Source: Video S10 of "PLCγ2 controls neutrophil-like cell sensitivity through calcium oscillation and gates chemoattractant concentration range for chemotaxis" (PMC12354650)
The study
The authors compare control (CTL) human HL60 cells, differentiated into neutrophil-like cells, with cells in which the phospholipase PLCγ2 is stably knocked down (plcg2 kd). They add the chemoattractant fMLP and follow signalling and migration by live confocal microscopy.

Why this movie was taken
To follow actin assembly after uniform 10 nM fMLP, added at the beginning of the movie. Top row: CTL; bottom row: plcg2 kd. Columns, left to right: GFP-F-tractin, an F-actin probe (green); plasma membrane marker (red); a greyscale transmitted-light view; overlay. Cells sit on fibronectin-coated glass. The printed clock runs from 0 to 1.167 min over 29 frames, about 2.5 s apart if evenly spaced. Scale bars differ: 10 µm top, 5 µm bottom.

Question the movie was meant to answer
Where is the F-actin probe relative to the plasma membrane over time after fMLP, and does this differ between control and knockdown cells?

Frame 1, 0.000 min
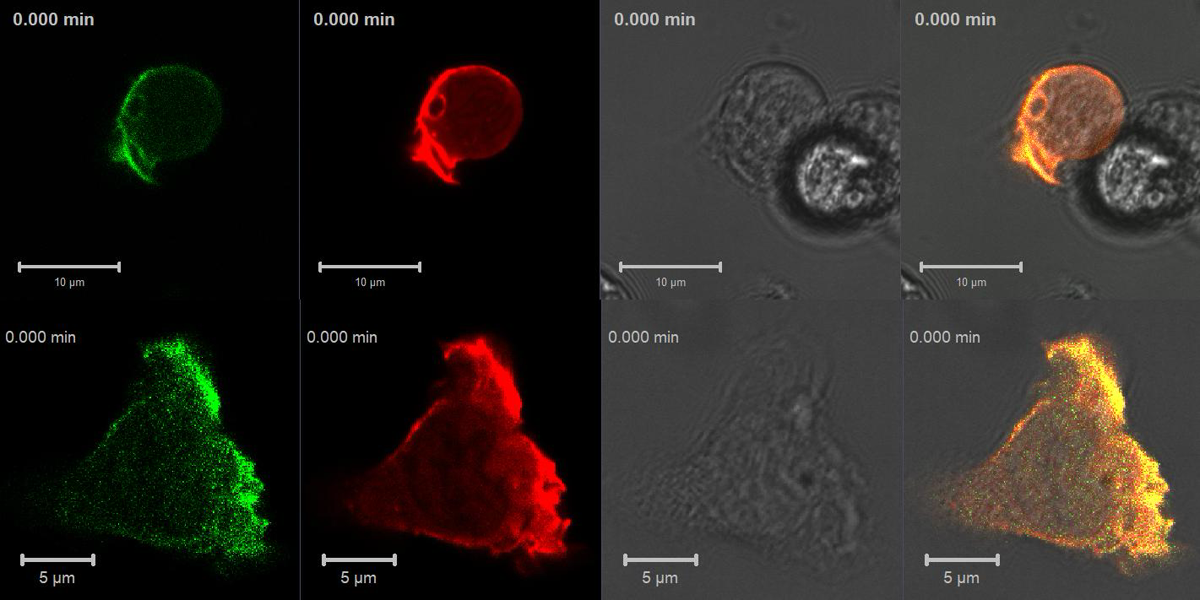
Neutrophil-like HL60 cells crawl by assembling branched actin beneath the plasma membrane. From other work, fMLP binds the Gi-coupled receptor FPR1, and the released Gβγ, acting through PI3K, Ras and Rac, activates WAVE and Arp2/3. Uniform fMLP normally triggers actin polymerization around much of the cortex within seconds; this then subsides and may break into local protrusions. PLCγ2 hydrolyses PIP2 to IP3 and DAG, so its loss could alter how strongly this response starts or how well it shuts off. F-tractin reports filament-rich regions, and the membrane marker shows where the cell edge lies.

Neither cell starts from an unpolarized state. The control cell has a rounded body with F-tractin concentrated in a ruffled protrusion on one flank, while the opposite cortex carries little. A membrane-lined ring with some F-tractin beside the ruffles may be a macropinosome or a membrane fold cut in cross-section. The knockdown cell is spread, with F-tractin concentrated in two ruffled lobes along one side and a tapering, probe-poor end opposite, probably its rear. In transmitted light it also holds a round, dark compartment about 1 µm wide at the base of its side lobe, probably a vacuole. Membrane marker is also dense in both cells' ruffles, so folded membrane may account for part of the F-tractin enrichment. Nothing yet shows fMLP reaching either cell, so this asymmetry probably reflects spontaneous or adhesion-driven activity.

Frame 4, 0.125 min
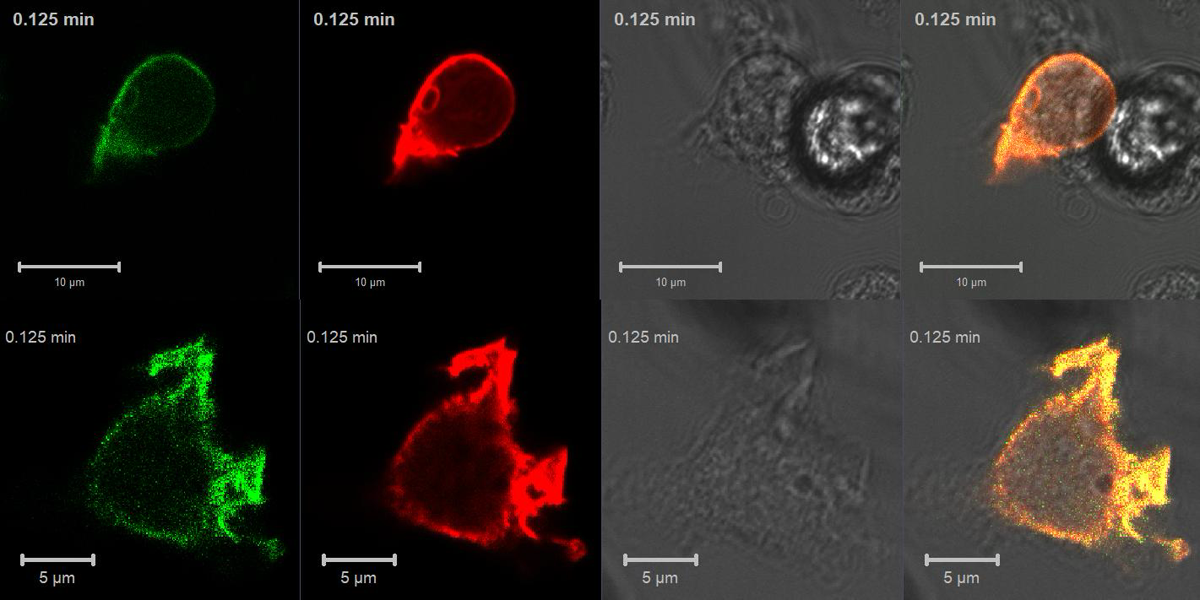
Both cells have now probably met fMLP, the knockdown near 0.042 min and the control near 0.083 min, when transmitted light in each row breaks into horizontal streaks. In the study's dye-marked movie, similar streaks coincide with ligand arrival. A large, fast-moving object, a pipette or swept-up cell, then crosses the knockdown's view.

In the control, the ruffles gather into a tapered protrusion. F-tractin on the opposite cortex gains about a quarter between 0.083 and 0.125 min, but the membrane marker gains just as much, so a shifted section explains it as well as early actin assembly. The ring's apparent opening at 0.083 min comes from sideways-displaced scan lines as the dish is shaken; it is intact before and after, so a vacuole remains as likely as a fold.

In the knockdown, F-tractin and membrane marker stay together as the two lobes become angular, folded sheets with gaps, and a punctate rim outlines the body. Its tapered end leaves the fluorescence section, but faint texture persists there in transmitted light, so a higher focal plane explains this better than retraction and may also sharpen the rim. Any PLCγ2 difference remains unresolved.

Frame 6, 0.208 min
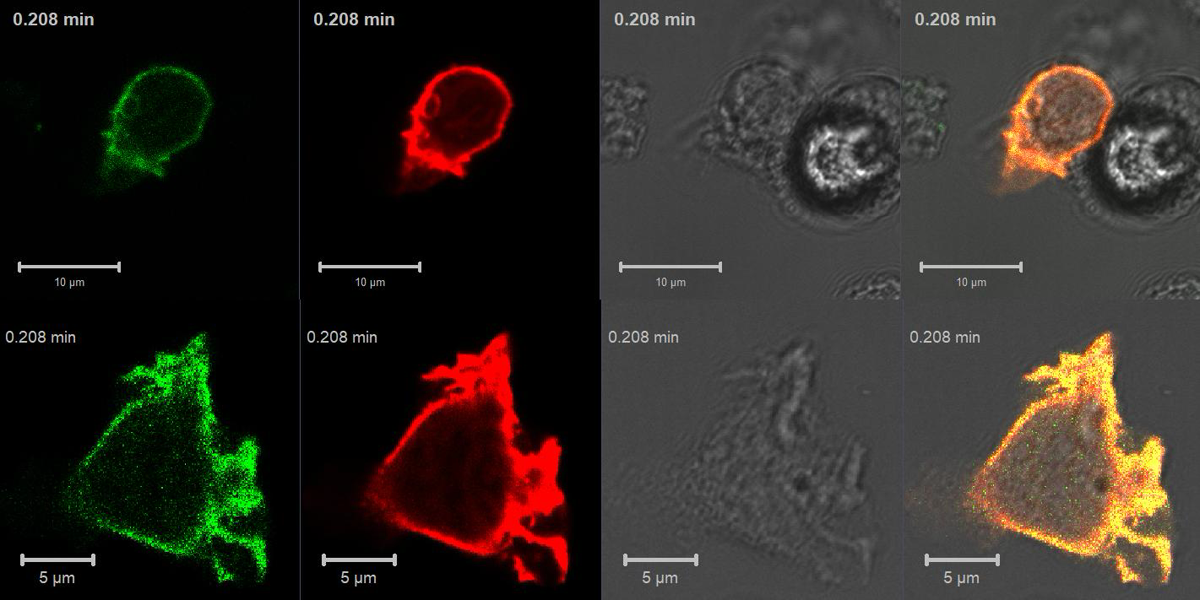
Both cells now show a stronger cortical rim, about 7 s after fMLP's likely arrival at the control and 10 s at the knockdown, a plausible time for Gβγ- and Rac-driven Arp2/3 assembly to build. The rim is not specific evidence of actin, though. Along the control's formerly probe-poor cortex, F-tractin and membrane marker each rise about 2.2-fold between 0.083 and 0.208 min, and their ratio stays near 0.35. Refocusing after the jolt or membrane wrinkling could do this without new filaments. In the study's PIP3 movie, by contrast, the control's probe rises at the rim while its membrane marker stays flat. The control's tapered protrusion breaks into short ruffles at its base and its tip fades from the section. The membrane ring persists.

The knockdown cell changes mostly after 0.167 min: its punctate rim becomes nearly continuous, the hooked lobe fills with finger-like folds, and the other lobe extends thin processes. Again both signals strengthen together, and the tapered end partly returns to the section, so focus contributes; the reshaped folds more likely reflect real ruffling. Losing most PLCγ2 evidently does not prevent vigorous protrusion. A loose cell drifting in beside the control shows that fluid disturbance continues.

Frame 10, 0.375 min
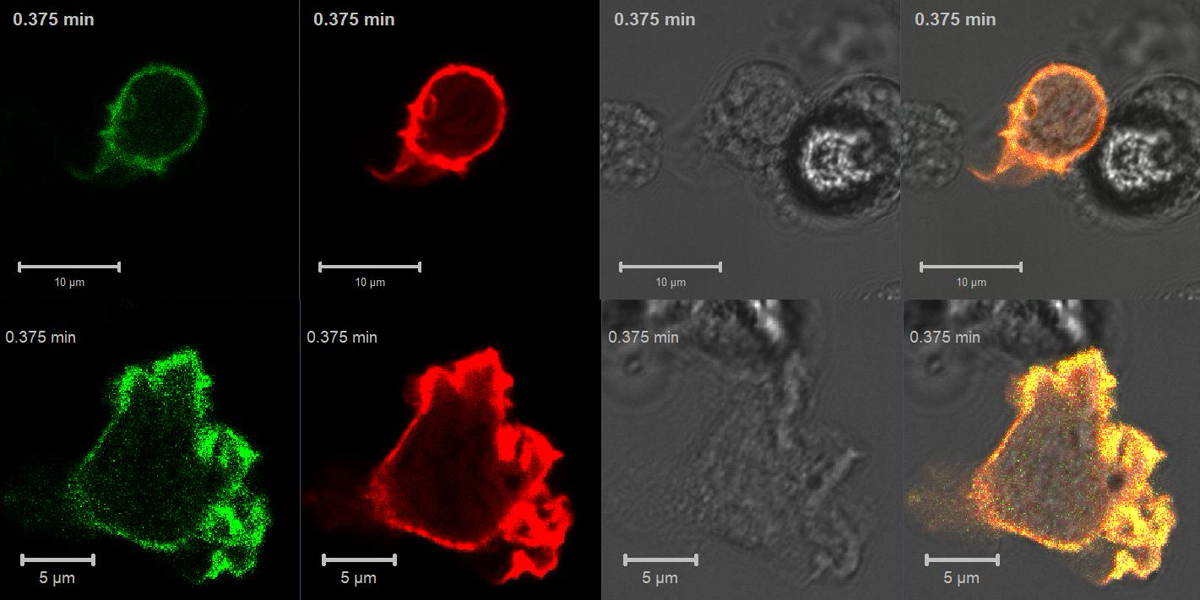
The knockdown cell's cortical rim peaks and begins to fade while its ruffles keep remodelling. On the smooth flanks F-tractin is brightest at 0.250 min, about 12 s after fMLP's likely arrival, then falls by about a third by 0.375 min. That suits a transient actin response, but the membrane marker falls too, by about a fifth, and the tapered end brightens and fades again, so focus may shape part of the curve. The fingers of the hooked lobe merge into a broad sheet by 0.292 min, which then becomes two blunt bumps edged with both signals, as expected if Arp2/3-driven assembly stays close to the membrane. The other lobe folds into loops around dark gaps, perhaps cup-like ruffles. From 0.333 min a round void excludes the membrane marker where transmitted light has shown a dark spot since the start, so this compartment predates fMLP.

The control cell keeps F-tractin around its cortex, now with short spikes, while its protrusion narrows into a thin, curved process that lengthens by about 1 µm. A longer process argues against withdrawal, although more of it may be entering the section.

A large, granular refractile body that reaches the knockdown at 0.375 min is probably a loose cell.

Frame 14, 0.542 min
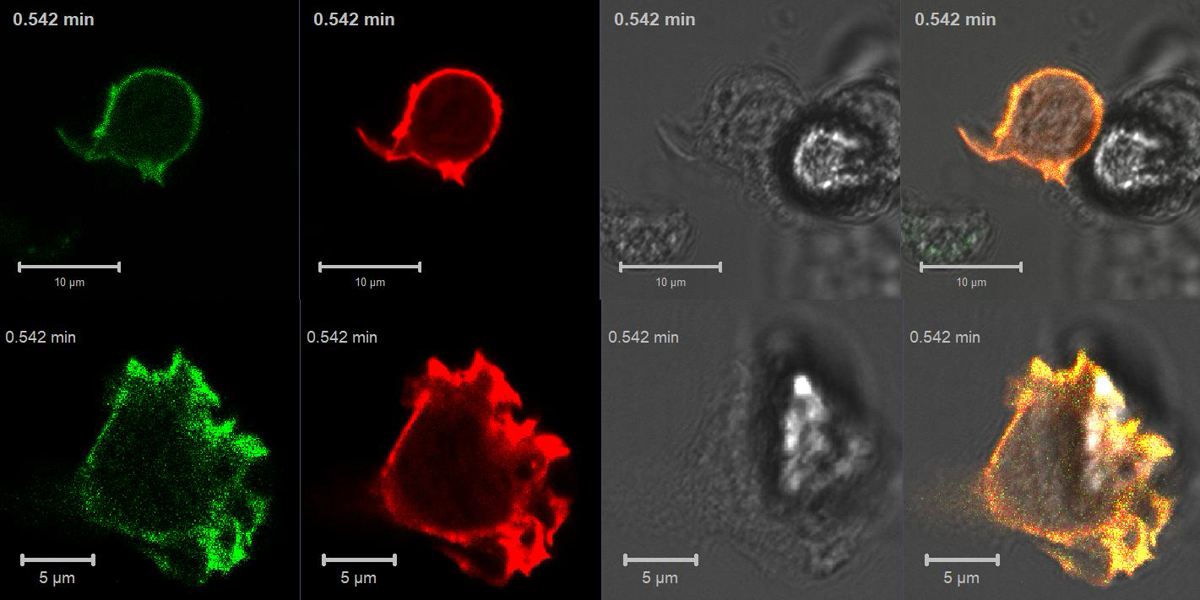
The control cell smooths its outline without losing cortical F-tractin, while the knockdown keeps ruffling along the side already active. In the control, most short spikes flatten, leaving a rounder body, a pointed ruffle and a thin process that swings outward. F-tractin along the body rim rises about a fifth and the membrane marker about a tenth, so the smoothing gives no sign that actin assembly has shut down between protrusions. The process carries F-tractin and is now visible in transmitted light, so it is a real extension. The bright membrane ring fades by 0.500 min, but a round compartment remains at its place in transmitted light and as a dark disc in the marker. That favours a vacuole now cut at another level over a fold that has opened.

The knockdown's upper lobe splits into pointed projections by 0.458 min, and its side loops become a jagged fringe of F-tractin and membrane marker. This could reflect weaker shutdown without PLCγ2, but the cell began more ruffled, and its smooth flanks change little overall. The round void beside the lobe persists. A granular loose cell moves across the upper lobe, so contact may contribute to the ruffling.

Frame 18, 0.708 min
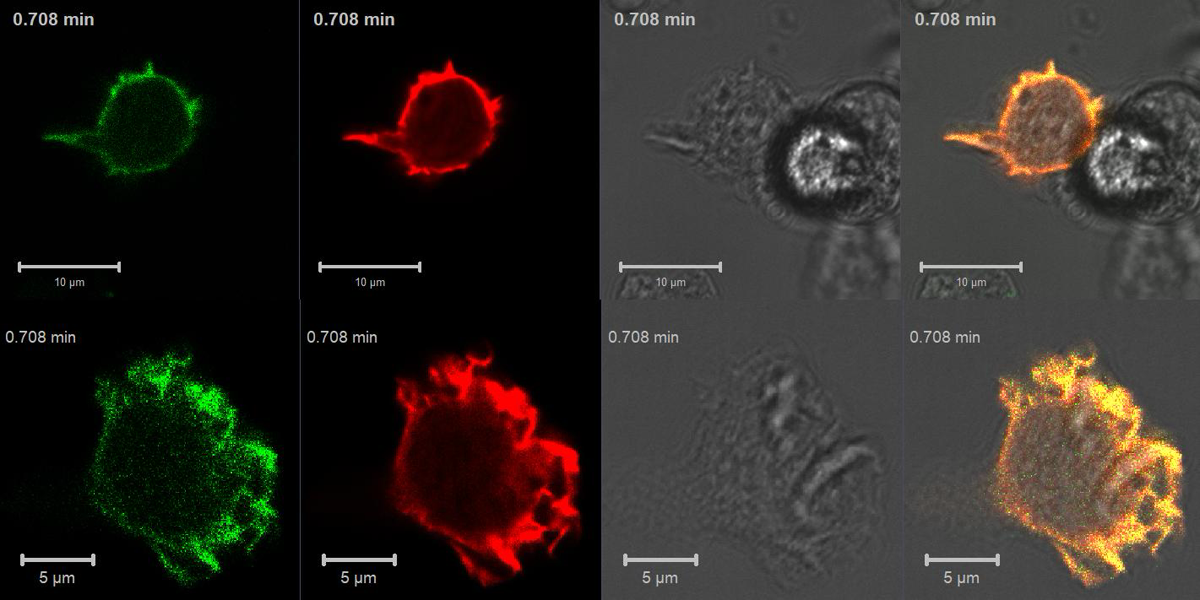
The control cell is raising new protrusions rather than settling into one site. From 0.625 min short spikes rise from its formerly smooth cortex, while the pointed ruffle shrinks away. F-tractin and membrane marker occupy both the spikes and the rim, suggesting that local Rac–Arp2/3 activity has moved to new places. Its thin process straightens and swings while its tip moves slightly farther from the body centre, from about 9.4 to 10.3 µm, so it is holding or extending rather than withdrawing. The round compartment left where the membrane ring stood is still there.

The knockdown cell keeps ruffling after the loose cell has gone at 0.583 min, so continued contact is not needed. Its ruffles spread around the upper lobe onto the neighbouring flank and curl into hooks. Along the side, a membrane loop encloses a large dark gap by 0.625 min, then smaller compartments replace it, as expected of folding, cup-like ruffles; no internalization is shown. The smooth flanks lose another fifth of their F-tractin and a third of their membrane marker, so the rim subsides, or leaves focus, while the ruffles continue. Both cells therefore sustain actin remodelling; the knockdown's ruffling is broader, but it started that way.

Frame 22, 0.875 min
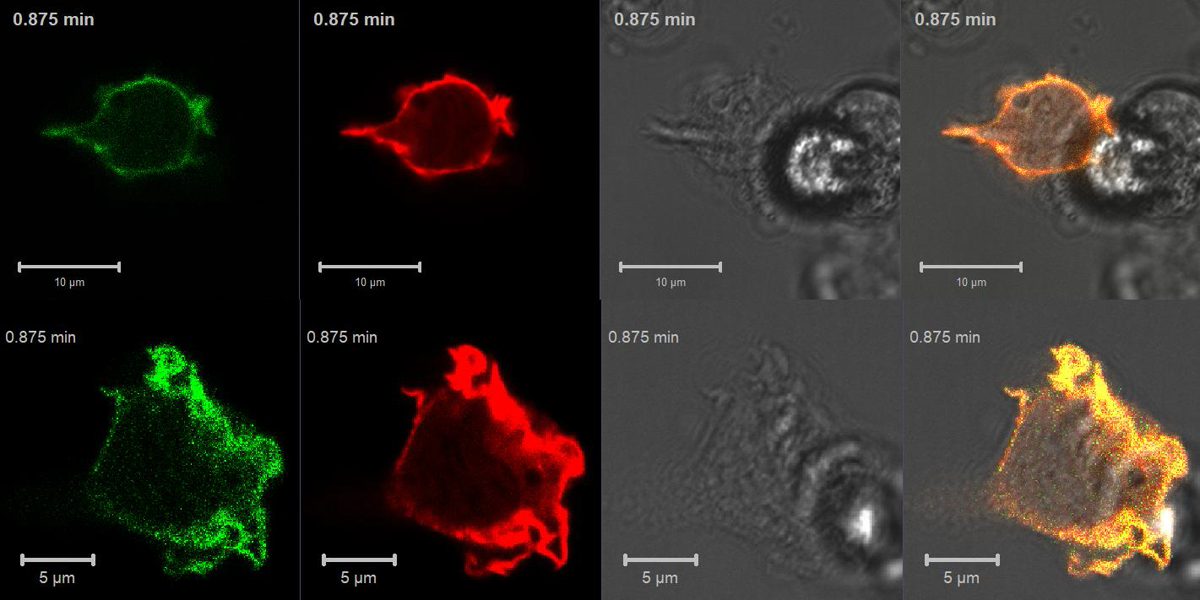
The knockdown cell is gathering its scattered ruffles into fewer, thicker ones. A hook on the upper lobe curls into a ring by 0.792 min, then becomes a dense knob rich in F-tractin and membrane marker, while neighbouring folds merge into a nearly continuous band. The adjoining flank loses most of its ruffles and straightens, leaving one hook. Total F-tractin in the section rises to a local high at 0.833 min, so Rac–Arp2/3 activity is probably being concentrated rather than shut off. The round void stays at the base of the side lobe as the folds around it change. Because a compartment was visible there before fMLP, it is probably a pre-existing vacuole rather than a product of these ruffles. Another loose cell reaches the lobe only at 0.875 min, too late to explain this consolidation.

The control keeps relocating small protrusions: its top spike lasts until 0.833 min, then flattens as a forked ruffle appears on the flank nearest its neighbours. That jump partly reflects a changed section. Its process stays extended. Cortical F-tractin dims by about a third by 0.833 min and recovers at 0.875 min; the membrane marker dips and recovers with it, so focus explains this better than a pause in assembly.

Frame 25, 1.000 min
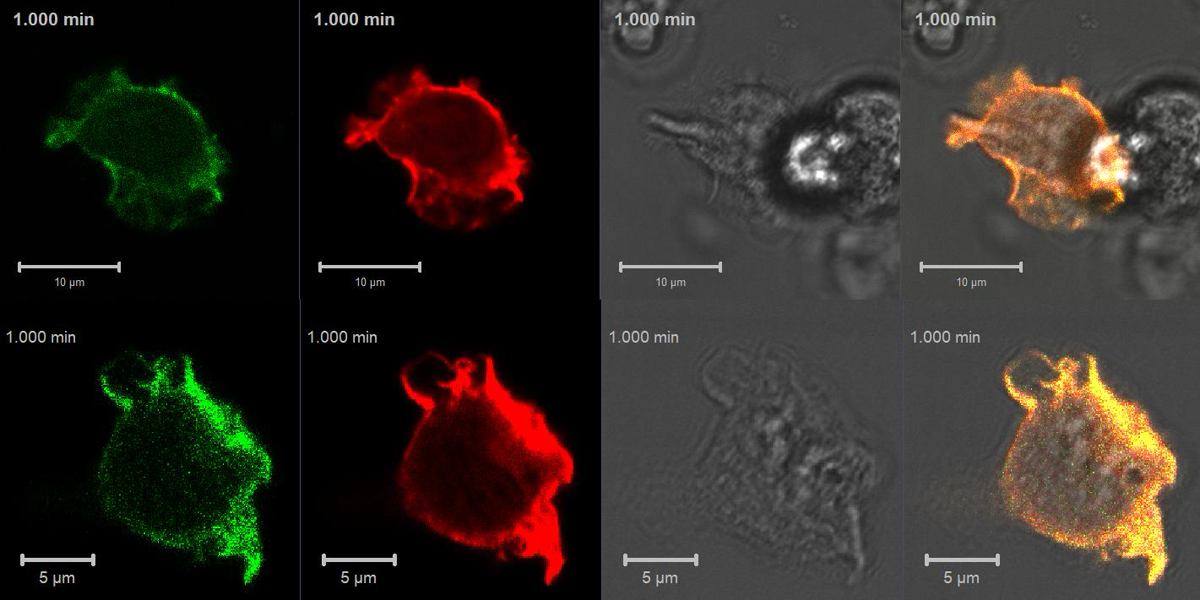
The control cell now displays broad, thin sheets, which weakens any contrast between a locally protruding control and a broadly ruffling knockdown. A new ruffle on the flank nearest its neighbours curls into a membrane ring by 0.958 min, probably a cup. By 1.000 min a lacy sheet carrying F-tractin and membrane marker is clear beneath the body, while the process ends in a ruffle, and the footprint in section has grown from about 118 to 170 µm² since 0.917 min. The sheet did not grow in one step: a faint haze of both signals already reaches within about 1 µm of its later margin at 0.958 min. Much of the gain is therefore a veil coming into the section as it settles or as focus moves toward the glass, and renewed Rac–Arp2/3 assembly may add to it.

The knockdown continues consolidating along its side, where the loops collapse into one pointed band. Its upper knob instead thins and opens, and the flank hook sweeps outward to meet it through a faint arc. F-tractin marks the arc, and the space inside is as dark as the medium, favouring a cup-like ruffle over a cytoplasm-filled bleb. Closure is not shown. The round void persists. The loose cell leaves without stopping this activity.

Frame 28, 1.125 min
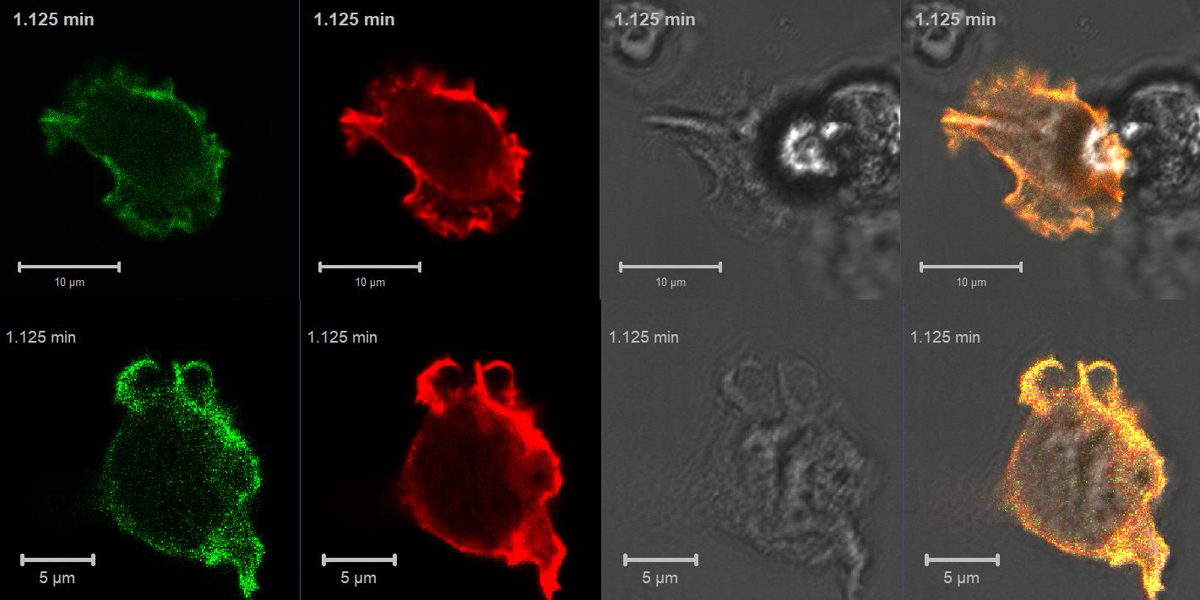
The knockdown cell is still forming cup-like ruffles, but its ruffling as a whole is thinning. The first arc thickens into a hook and has a gap again by 1.125 min, favouring a reopening ruffle over a sealed macropinosome. The knob beside it collapses, and from 1.083 min the neighbouring spike carries a second curled loop. F-tractin lines both loops, which enclose medium-dark spaces. The dense flank band narrows as its folds flatten or leave the section. Total F-tractin in the section falls by about a fifth from 1.000 min, and both the upper lobe and the side lose signal, so this is not simply activity moving to the upper lobe. Membrane marker falls too, leaving bleaching, focus or declining assembly as explanations. The round void keeps its place, consistent with a stable vacuole.

The control cell is showing ruffles at several edges. Its lower sheet persists and becomes more continuous with the body, while F-tractin and membrane marker gather in ruffles at the margin; short spikes also fill the flank beside the process. The footprint grows more slowly, from about 170 to 195 µm². Persistence supports a real sheet, although a section closer to the glass could exaggerate this spreading. Neither cell has shut down actin remodelling, so these views give no clear PLCγ2-dependent difference.

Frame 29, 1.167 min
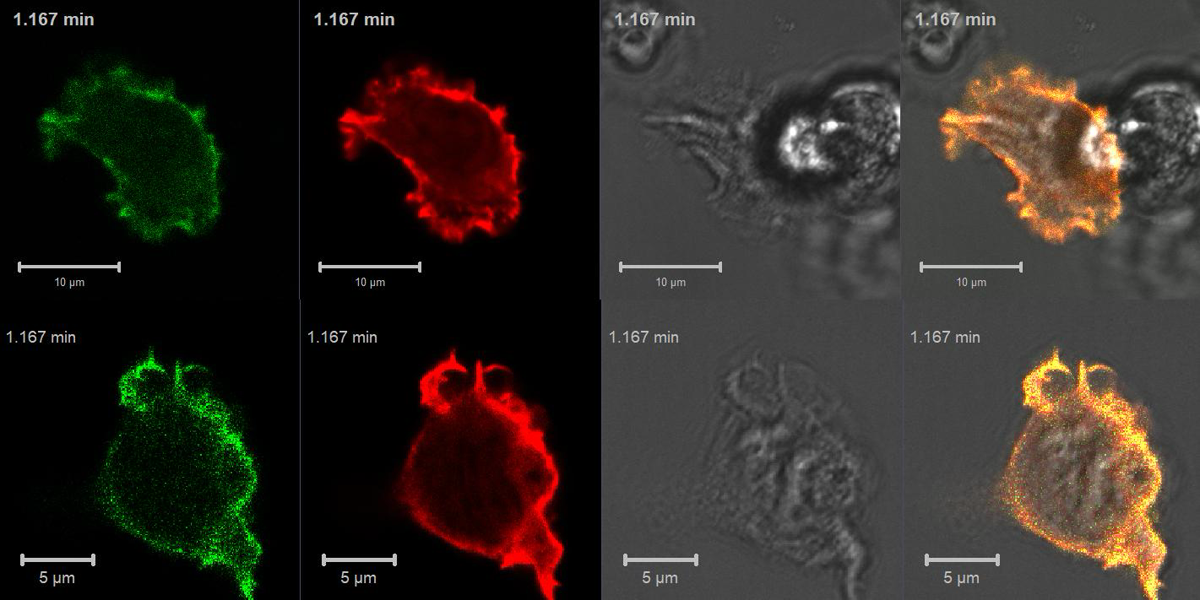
Both cells are still rebuilding their ruffles as the movie ends, so neither has entered a quiet phase after stimulation. In the knockdown, a pointed spike carrying F-tractin and membrane marker rises from the crest of the upper hook within about 2.5 s, probably through local filament growth or a fold pinched upward. The second loop loses its outer arm and leaves a short arc, so it was more likely an open, cup-like ruffle than a sealed macropinosome, unless that arm simply left the section. The flank below becomes scalloped, and the round void persists.

The control's lower sheet holds its extent while its margin breaks into separate lobes and buds, and the edge nearest its neighbours smooths, consistent with Rac–Arp2/3 activity shifting along the rim.

F-tractin stays concentrated at the membrane in both cells, about 65 s after fMLP's likely arrival at the control and 68 s at the knockdown. With one cell each, unequal starting states and a membrane marker that rises and falls with F-tractin, this movie alone cannot establish a PLCγ2 effect.

